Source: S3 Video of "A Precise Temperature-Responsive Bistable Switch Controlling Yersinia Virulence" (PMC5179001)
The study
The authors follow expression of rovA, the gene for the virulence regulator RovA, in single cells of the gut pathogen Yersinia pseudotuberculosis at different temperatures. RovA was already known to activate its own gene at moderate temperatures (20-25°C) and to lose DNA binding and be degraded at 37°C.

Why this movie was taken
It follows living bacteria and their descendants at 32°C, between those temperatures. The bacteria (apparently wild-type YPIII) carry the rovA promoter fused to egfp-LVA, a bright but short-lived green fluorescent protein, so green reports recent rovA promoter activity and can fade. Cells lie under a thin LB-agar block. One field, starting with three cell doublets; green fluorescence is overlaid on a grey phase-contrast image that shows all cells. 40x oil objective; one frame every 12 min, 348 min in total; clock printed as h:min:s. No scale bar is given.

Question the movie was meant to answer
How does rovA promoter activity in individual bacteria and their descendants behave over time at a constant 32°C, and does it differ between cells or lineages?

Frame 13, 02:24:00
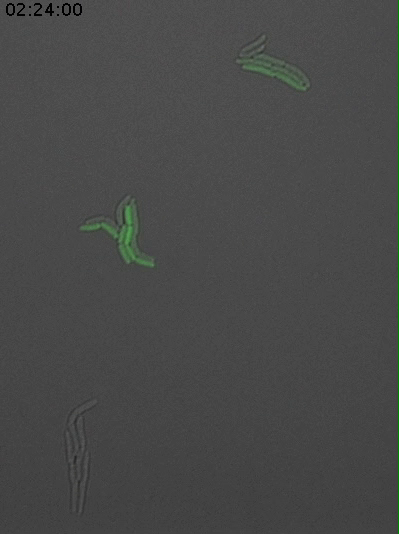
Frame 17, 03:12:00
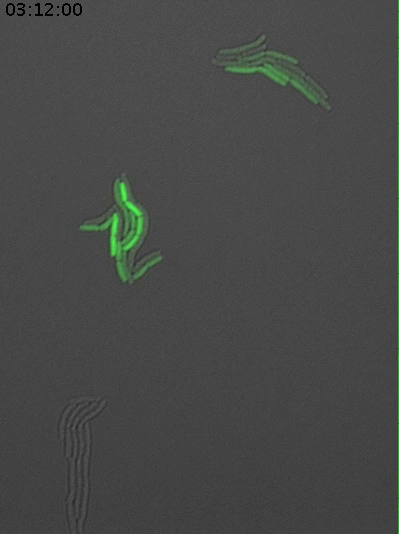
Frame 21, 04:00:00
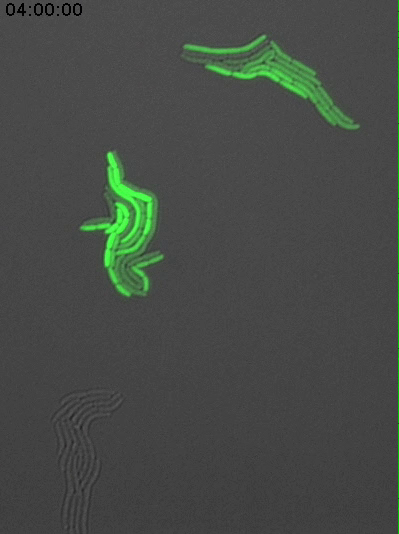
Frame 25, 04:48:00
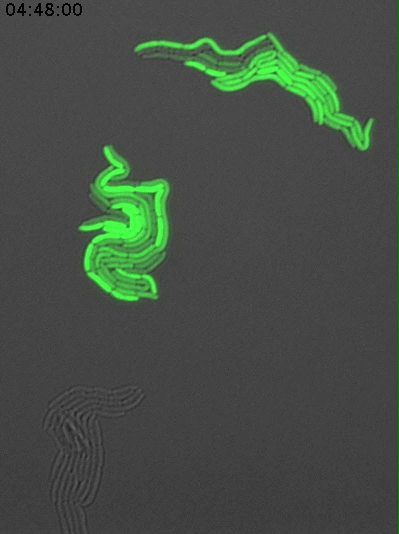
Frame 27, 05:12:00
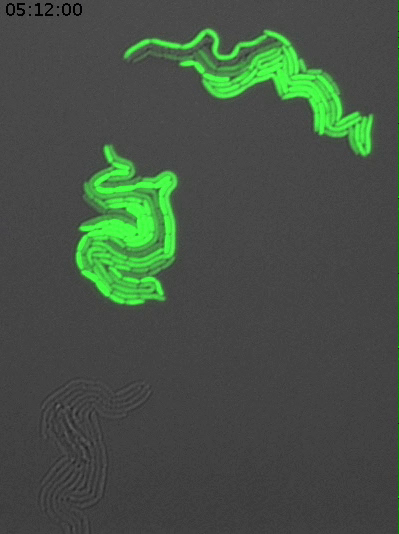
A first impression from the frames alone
An almost silent rod turns strongly ON while elongating as a filament without visible division, next to relatives that stay dim. The rod is near background around 2:24-2:48, regains weak reporter by 3:12 and is strongly positive by 4:00. It lengthens well beyond newborn size before a clear division site appears at about 4:12-4:24. Rods beside it, probably close relatives, remain dim to the end. One possibility is that delayed division or stress (for example SOS) accompanies activation. Another is that a longer cell with more gene copies and no partitioning at division lets RovA accumulate past a feedback threshold. Neither link is in the background. This is a single cell, and glare could hide a septum.

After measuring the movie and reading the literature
A cell switches on while delaying its division
One Yersinia cell (1 followed in this movie) turned its rovA reporter back on while growing to nearly five times its newborn length before it visibly divided; whether the delayed division had anything to do with the switch cannot be told from this one event, and the little comparison available leans towards coincidence.

The deciding tests are missing: no membrane stain, no SOS reporter, no forced filamentation, and automatic counting of length against switching failed. What follows concerns one cell.

The observation holds. The rod is 23 px long at 2:00 and 110 px at 4:24. Its reporter, weak early on, fades to a minimum at 2:48, rises from 3:00 and is strong by 4:00. No constriction is measurable up to 3:36, at 2.9 times birth length, although boundaries in the row just below are resolved; a clear one appears in the rod at 4:24, a third of the way along. Between 3:48 and 4:12 compression ripple leaves only judgement by eye. The rows beside it stay far dimmer, though they brighten slowly.

The proposed link, that delayed division or stress accompanies or causes activation, cannot be settled. Leaning against length as the trigger: the fade stops at 40-47 px, and most of the lengthening comes later. Since the fluorescent protein must mature, the promoter turned on earlier still (inference). In S2, two traced rods were first seen greening at 28 and 36 px, in a group that kept dividing. In the dark bottom colony one rod reached 49 px without a constriction or any green, with junction controls from the same colony.

These comparisons are weak. The onset length is already 15-35% above the mother's length at division, so some delay may have come first. The dark rod is no longer than the filament at its onset, its later trace is borderline for a septum, and its colony never turns green at all. A rod in the middle group that first looked like a counterexample was dropped, because the trace did not grow as one cell should. S1 was judged by eye.

Stress is untested. The pad contains carbenicillin and the reporter plasmid carries the resistance, which could slow division. Envelope stress is reported to repress rovA, the wrong direction, but SOS was not examined.

The simplest account, about 70% likely, is that the spontaneous switch the authors report occurred in a rod that also divided late. The only time-lapse figure found, Fig 1E, shows another movie, and I found nothing on cell length in the text. The general idea that cell volume affects bistable switching is published for other bacteria. What is left as new is a single anecdote. Counting onset length in many stained cells, with and without carbenicillin, would settle it.

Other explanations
A. Extra length or missed partitioning carries RovA past its threshold (about 13%). For: 1 overlapping event; onset slightly above usual division length; theory and re-analysed reporter traces of switching up during growth (PMC4398428). Against: most lengthening follows onset; 2 S2 rods green at 28 and 36 px; copies and volume rise together, so concentration need not rise (inference).
B. Stress or SOS delays division and activates rovA (about 8%). For: carbenicillin in agar. Against: envelope stress through CpxR is reported to repress rovA (abstracts). SOS is untested.
C. ON state or reporter load delays division (about 5%). For: most elongation follows onset. Against: ON cells in S1 and S2 divide.
The remaining 4% or so is other causes.
Separate question, D: hidden septa or a chain, about 10%. Against: boundaries are resolved nearby and later in the rod itself. For: ripple after f19, 5 px wide cells.
E. Glare or display scaling: rejected for the rod (green ridge on the rod with dimmer rows between it and other bright cells).

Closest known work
Nearest opened: PMC4398428 (passages), theory that bistability depends on cell volume, with reporter traces (E. coli lac, B. subtilis competence) switching up during growth and down after division; same idea, other organisms, no filament. PMC5179001 (source, opened): same switch and movie, no cell length found. PMC4138020 (passages): Salmonella bistable virulence with single-cell elongation rates; not length as a trigger. PMC3158067 (keyword passages opened; claim from abstract) and PMC6298763 (abstract only): CpxR represses rovA. Left as new: only one filamenting RovA cell switching ON, an anecdote. Searches found nothing on RovA and filamentation.

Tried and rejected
Automatic segmentation for a length-green correlation failed in crowded groups; no population statistic is claimed. The middle-colony outer rod was dropped as a counterexample: 61-68 px and green 14-15 at f16-17, but the follow-up trace stays at 65-69 px to f20 instead of growing, so it is probably not one cell, and its green rises 19, 24, 34, at least partly from the bright row inside it. Bottom top rod after f22 was dropped: 84, 70, 89 px is inconsistent. S2 lengths of 15-35 px from hand end points mostly measure cells already ON, so they are not onset lengths. S1 lengths were judged only by eye. The green-dip measure is meaningless in dark cells. The upper colony's median green rise (8 at f15, 37 at f19, 62 at f21) depends on a mask that grew from 880 to 3185 px and is only supporting.

